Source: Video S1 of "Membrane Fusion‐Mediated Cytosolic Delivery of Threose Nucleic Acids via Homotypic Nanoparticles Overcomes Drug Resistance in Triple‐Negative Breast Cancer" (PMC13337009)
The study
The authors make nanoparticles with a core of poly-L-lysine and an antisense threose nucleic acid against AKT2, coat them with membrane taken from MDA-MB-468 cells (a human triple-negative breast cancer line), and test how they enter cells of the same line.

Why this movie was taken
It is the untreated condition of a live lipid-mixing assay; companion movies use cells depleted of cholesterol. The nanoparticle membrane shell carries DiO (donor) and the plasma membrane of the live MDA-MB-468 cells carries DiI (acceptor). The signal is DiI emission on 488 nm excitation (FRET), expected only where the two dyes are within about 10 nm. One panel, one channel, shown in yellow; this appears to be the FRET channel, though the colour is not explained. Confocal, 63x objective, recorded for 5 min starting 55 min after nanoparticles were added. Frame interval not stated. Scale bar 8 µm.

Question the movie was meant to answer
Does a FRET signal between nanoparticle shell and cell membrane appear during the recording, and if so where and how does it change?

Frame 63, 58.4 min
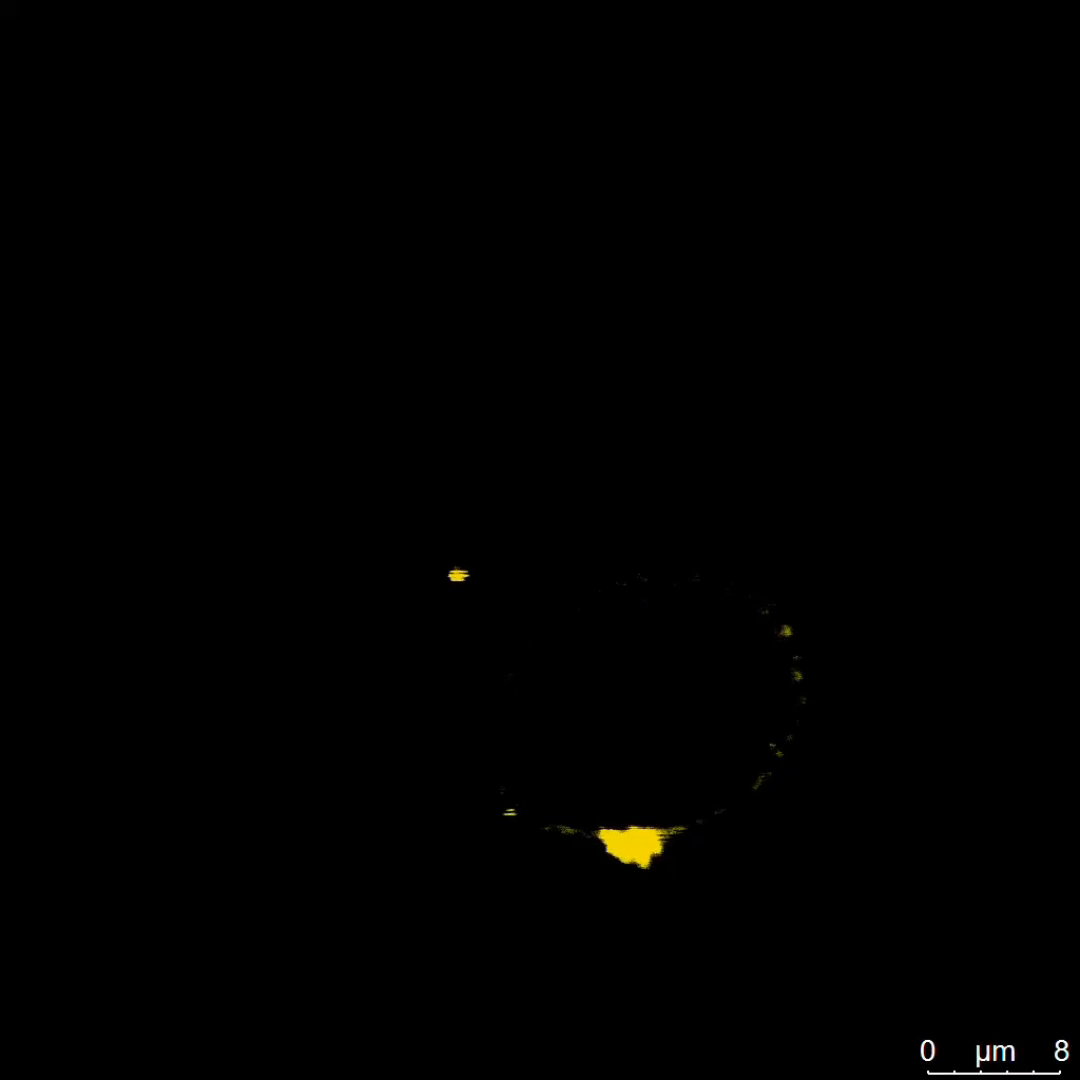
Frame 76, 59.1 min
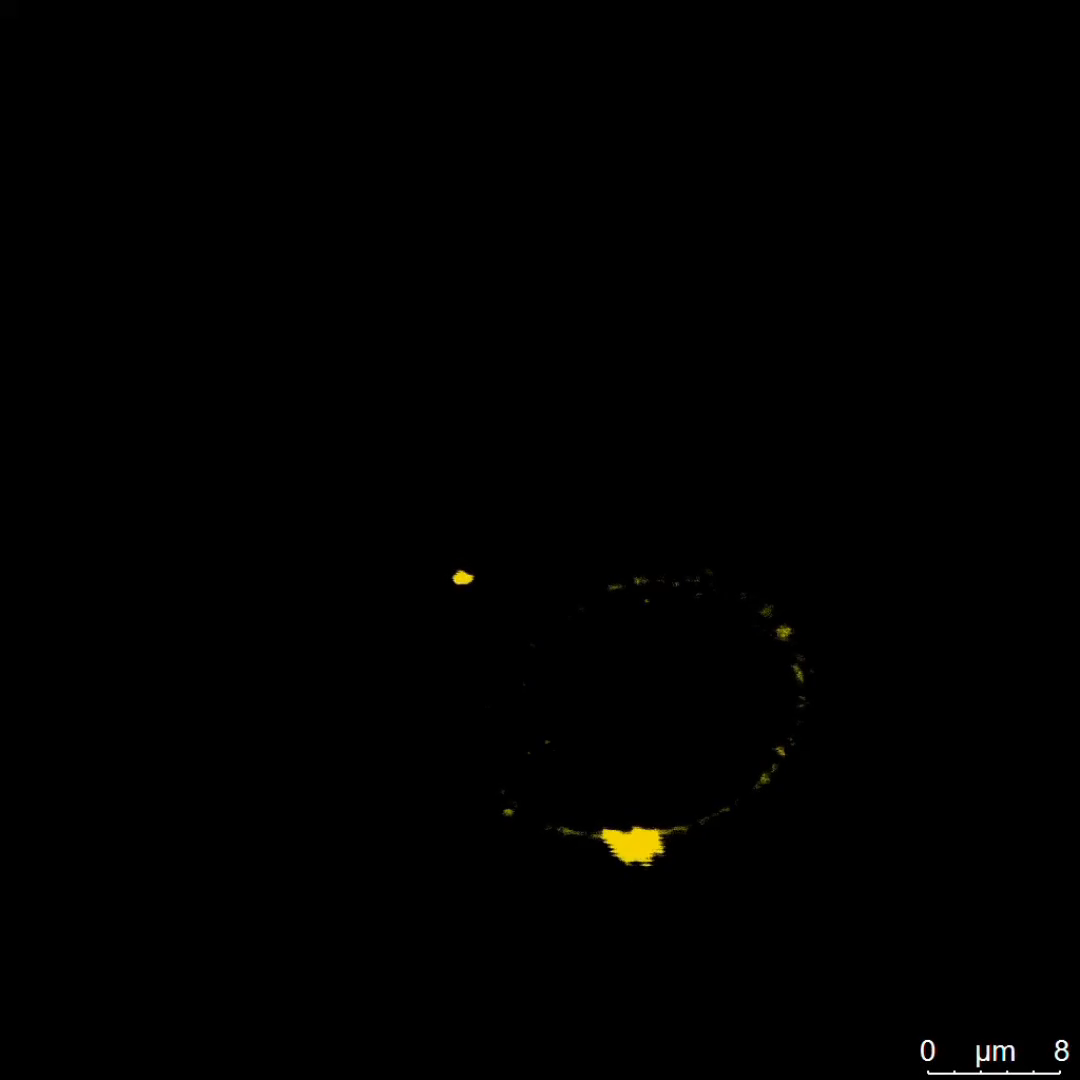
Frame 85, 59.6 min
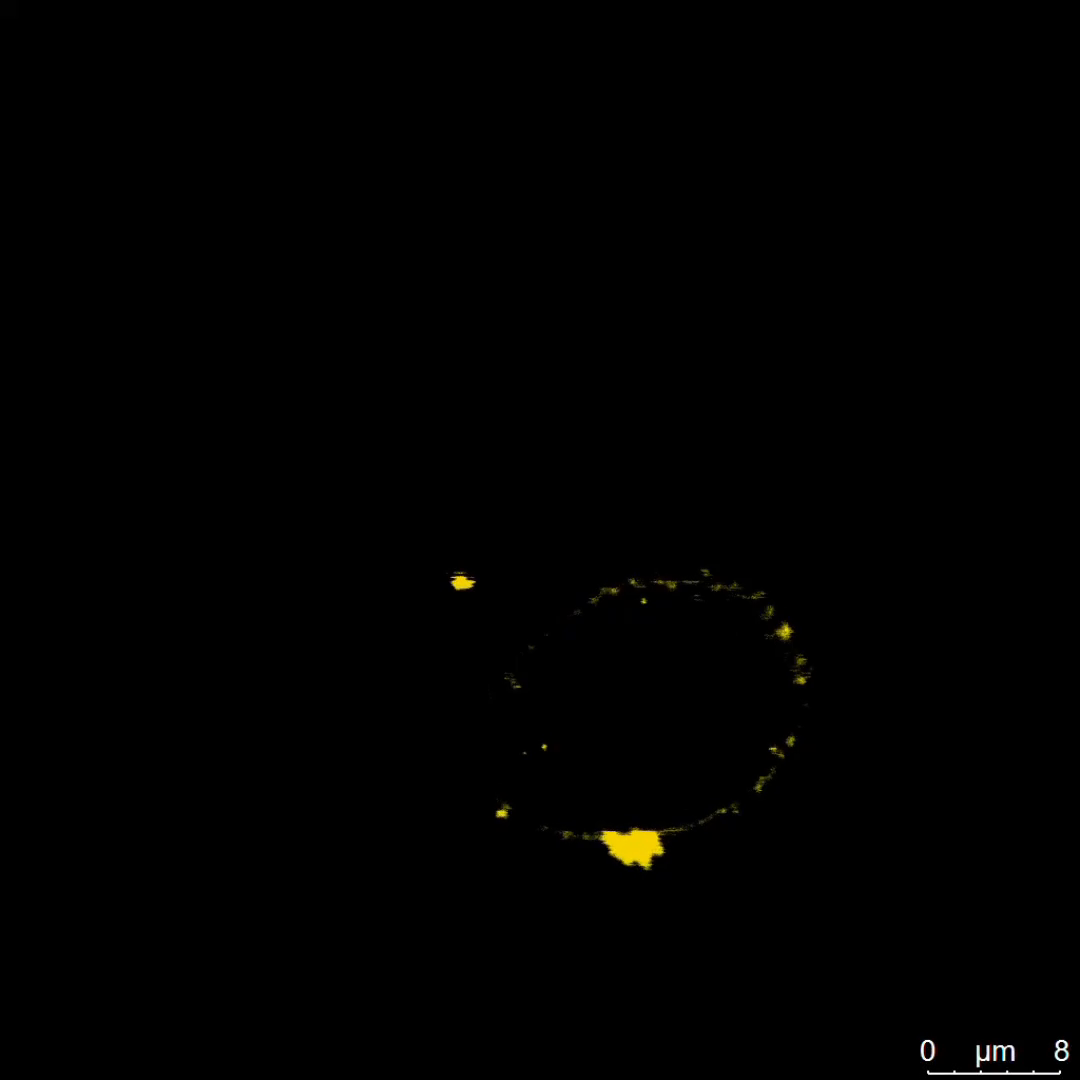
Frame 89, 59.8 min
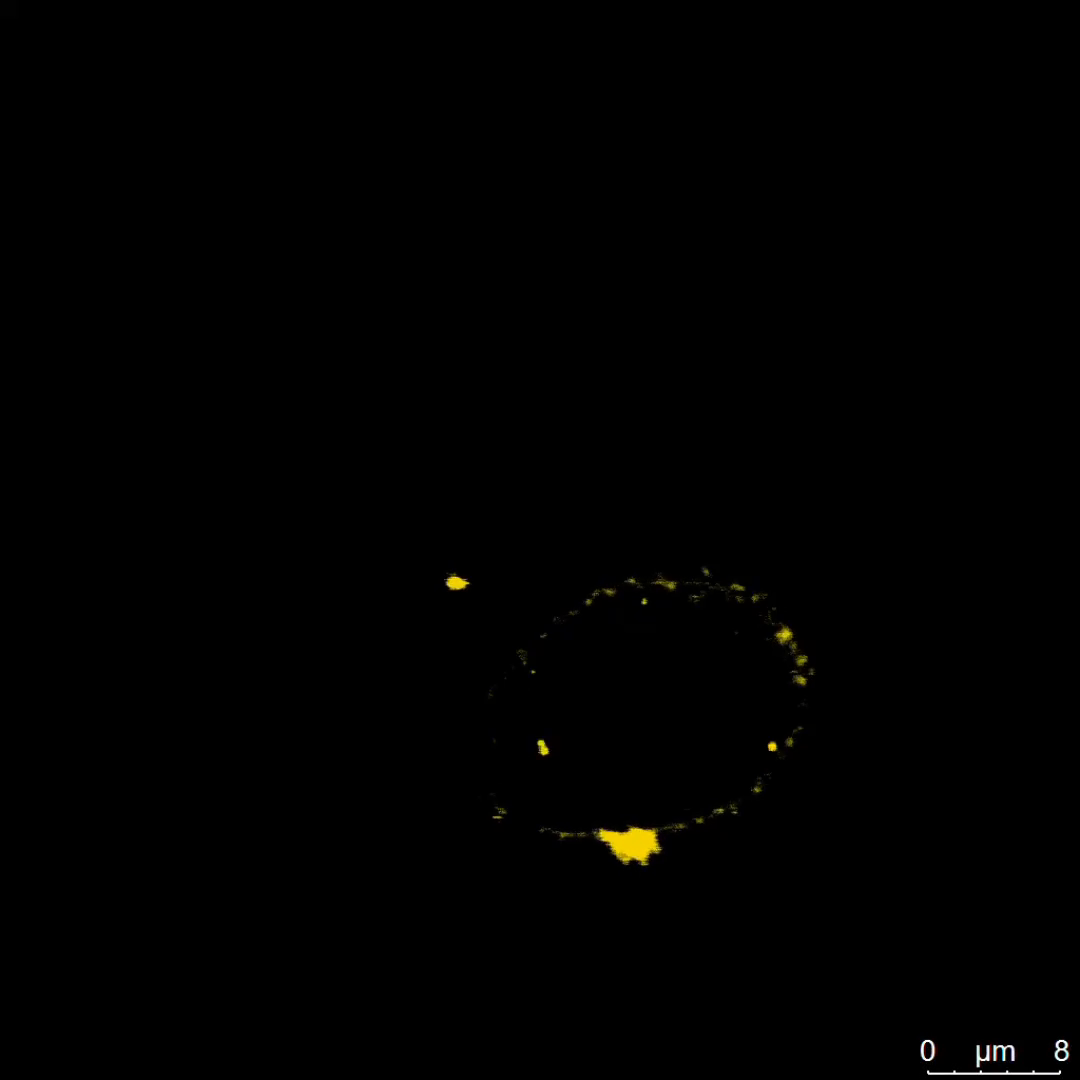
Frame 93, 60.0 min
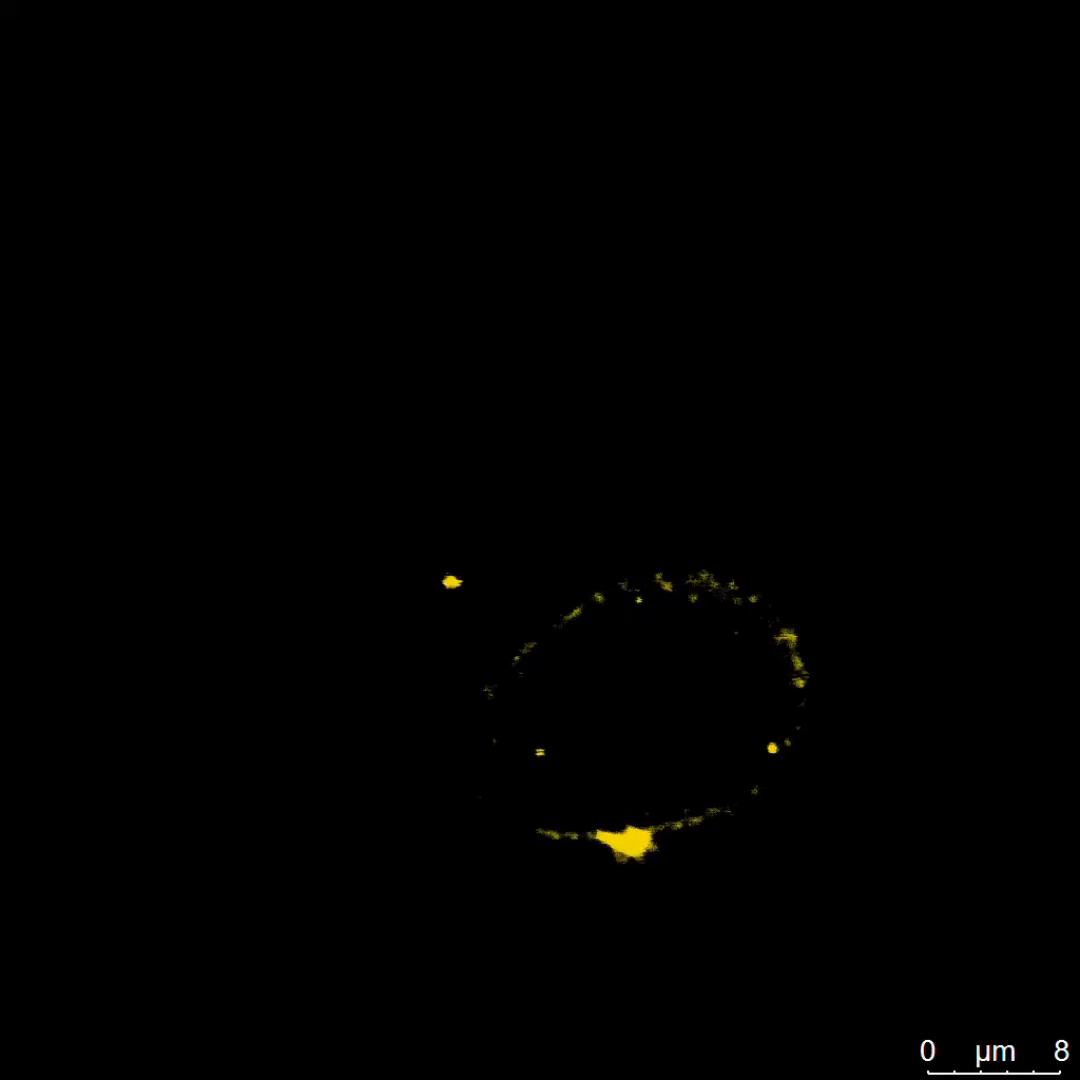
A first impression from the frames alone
Compact interior FRET spots appear within about 12 s and are brighter than most of the surface. Seen: a faint interior speck at 59.4-59.6 min becomes a bright double spot by 59.8 min. On the opposite flank, streaky signal near the membrane is replaced by a round spot that persists to 60.0 min. Both are brighter than almost all of the outline apart from the patch. From my notes on the companion recording, both sites contain DiO and DiI. Known: endocytosis can carry plasma membrane and bound cargo inward together. Inference: mixed shell and cell lipid may be concentrated in vesicles, so surface mixing and endocytosis would be coupled rather than alternative routes. Infolded membrane, or vesicles moving into focus, could look the same.

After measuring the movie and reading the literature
Fusion signal appears at one spot inside cell
In the one dye-stained cell filmed, one of two reported spots lies clearly inside the outline, and it gave the assay's 'fusion' signal only after cell-membrane dye already there was joined by nanoparticle dye; whether it is a vesicle was not tested.

The deciding tests are missing: no z-stack, endocytic marker, content label or second untreated stained cell. Everything here rests on one cell. The assay asks whether nanoparticle coat dye comes within about 10 nm of cell-membrane dye. The first reader saw that signal as compact spots inside the outline.

One of the two spots is securely inside. The left lies 3.3 µm in. It ramps from zero over about a minute, jumps 5.4-fold in one interval, then drops 63%. The right is 0.3 µm from the fitted outline and joined to the rim in DiI, so a fold or bud is likelier. Both outshine nearly all of the rim on a clipped display.

The two-dye movie of the same cell supplies the order of events. Its last four images match S1 images 80, 85, 89 and 93. At the left site cell-membrane dye is present while nanoparticle dye is at background; nanoparticle dye arrives and FRET follows. Counting punctum-images in the matched pairs, inner objects with both dyes exceeded a FRET peak of 90 in 6 of 8, objects with DiI but little DiO in 0 of 12, and the neighbour cell's DiO puncta exceeded 12 in 0 of 47. These repeated images of a few puncta are not independent. They argue well against optical leak.

Three results go against the reading. One inner object with both dyes gave no FRET. In the last image the left spot's red/green ratio, 0.38, falls within the DiO-only range of 0.18-0.46, so overlap is firm in only two images. Total red around the cell also rises 58%, and the last image shows shape changes, so movement through focus remains plausible. The cholesterol-depleted movies do not settle it, because their inner DiI puncta lack DiO.

Seen: both dyes and FRET at one interior site, DiI first. Untested: that it is an endocytic vesicle, where mixing occurred, and whether it was fusion or dye transfer.

The paper argues that endocytosed particles cannot give FRET, so the assay separates fusion from endocytosis. This one site raises a question about that argument; it does not refute surface fusion. The passages read and the full supplement text do not mention interior signal; Figure 6A could not be opened. Nearest known is cubosome work with lipid dilution inside a vesicle, and viruses fuse in endosomes. What is left as new is one FRET-gaining interior site with a membrane-coated particle: a modest new case of a known kind.

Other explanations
(1) Surface fold, bleb or bud. Left about 0.25, right about 0.75. For: the right DiI bump joins the rim throughout S2. Against for left: 3.28 µm inside, discrete puncta. Without z this is not excluded.
(2) Already mixed objects moving into the plane; left about 0.35 as the cause of the one-interval jump. For: left puncta move and merge; in the last image the patch shrinks and the lower-left spot vanishes; mean DiI rim radius rises 92.3 to 94.1 px. Against: radius is 91.7-92.8 px before that, and DiI was in plane before DiO. Radius is insensitive to small z-shifts.
(3) Dye transfer, adsorbed dye aggregates or close packing without bilayer fusion: about 0.3, overlaps with all the above. For: the large patch is positive for both dyes and FRET from the first image, so mixed-dye material need not report a fusion event.
(4) DiO bleed-through: about 0.02 (0 of 47 neighbour puncta above 12). Direct DiI excitation: about 0.03 (0 of 12 above 55). Clipped floor hides weak leak.
(5) Display or scan artefact: the two stripes in image 93 are probably line jitter; the double spot in image 89 has a paired counterpart in S2 image 72.

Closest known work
Nearest: PMC12590531 (opened), cubosomes in CHO cells. Same: live FRET lipid reporting, surface fusion and endocytosis in the same cells, a single intracellular vesicle (about 3 µm, about 8 min) with limited lipid dilution. Different: both dyes on the particle, FRET loss rather than gain, no stained cell membrane, no cell-membrane coat. 
PMC3297528 (opened): HIV-1, lipid mixing at plasma membrane and dye-retaining fusion in endosomes. Virus, no DiO/DiI FRET. 
PMC4667933 (opened): HMPV, transfer of membrane dye to intracellular vesicles. Virus, dequenching. 
PMC6268766 (opened): fusogenic liposome lipids reach plasma membrane and endocytic recycling-type compartments. No FRET. 
Left as new: FRET gain at one interior, previously DiI-positive site with a cancer-cell-membrane-coated particle. Not found in the searches, which showed only titles and openings for most hits.

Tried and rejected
Bleed-through and direct excitation: rejected on counts (0 of 47, 0 of 12). Gain change in DiO: extracellular particle peaks show no steady trend (median 90-140) while neighbour mean DiO rises from 0.47 to 9.16. Against a perfectly stable recording: total red around the target cell also rises 58% (808,692 to 1,275,299), unexplained. Red ring as vesicle wall: rejected. Right spot as secure interior vesicle: rejected. '12 s appearance': rejected as worded for both. MβCD as a negative control for interior mixing: rejected, since DiO is absent at those puncta. A check returned nothing; rerun as 28 and 29.

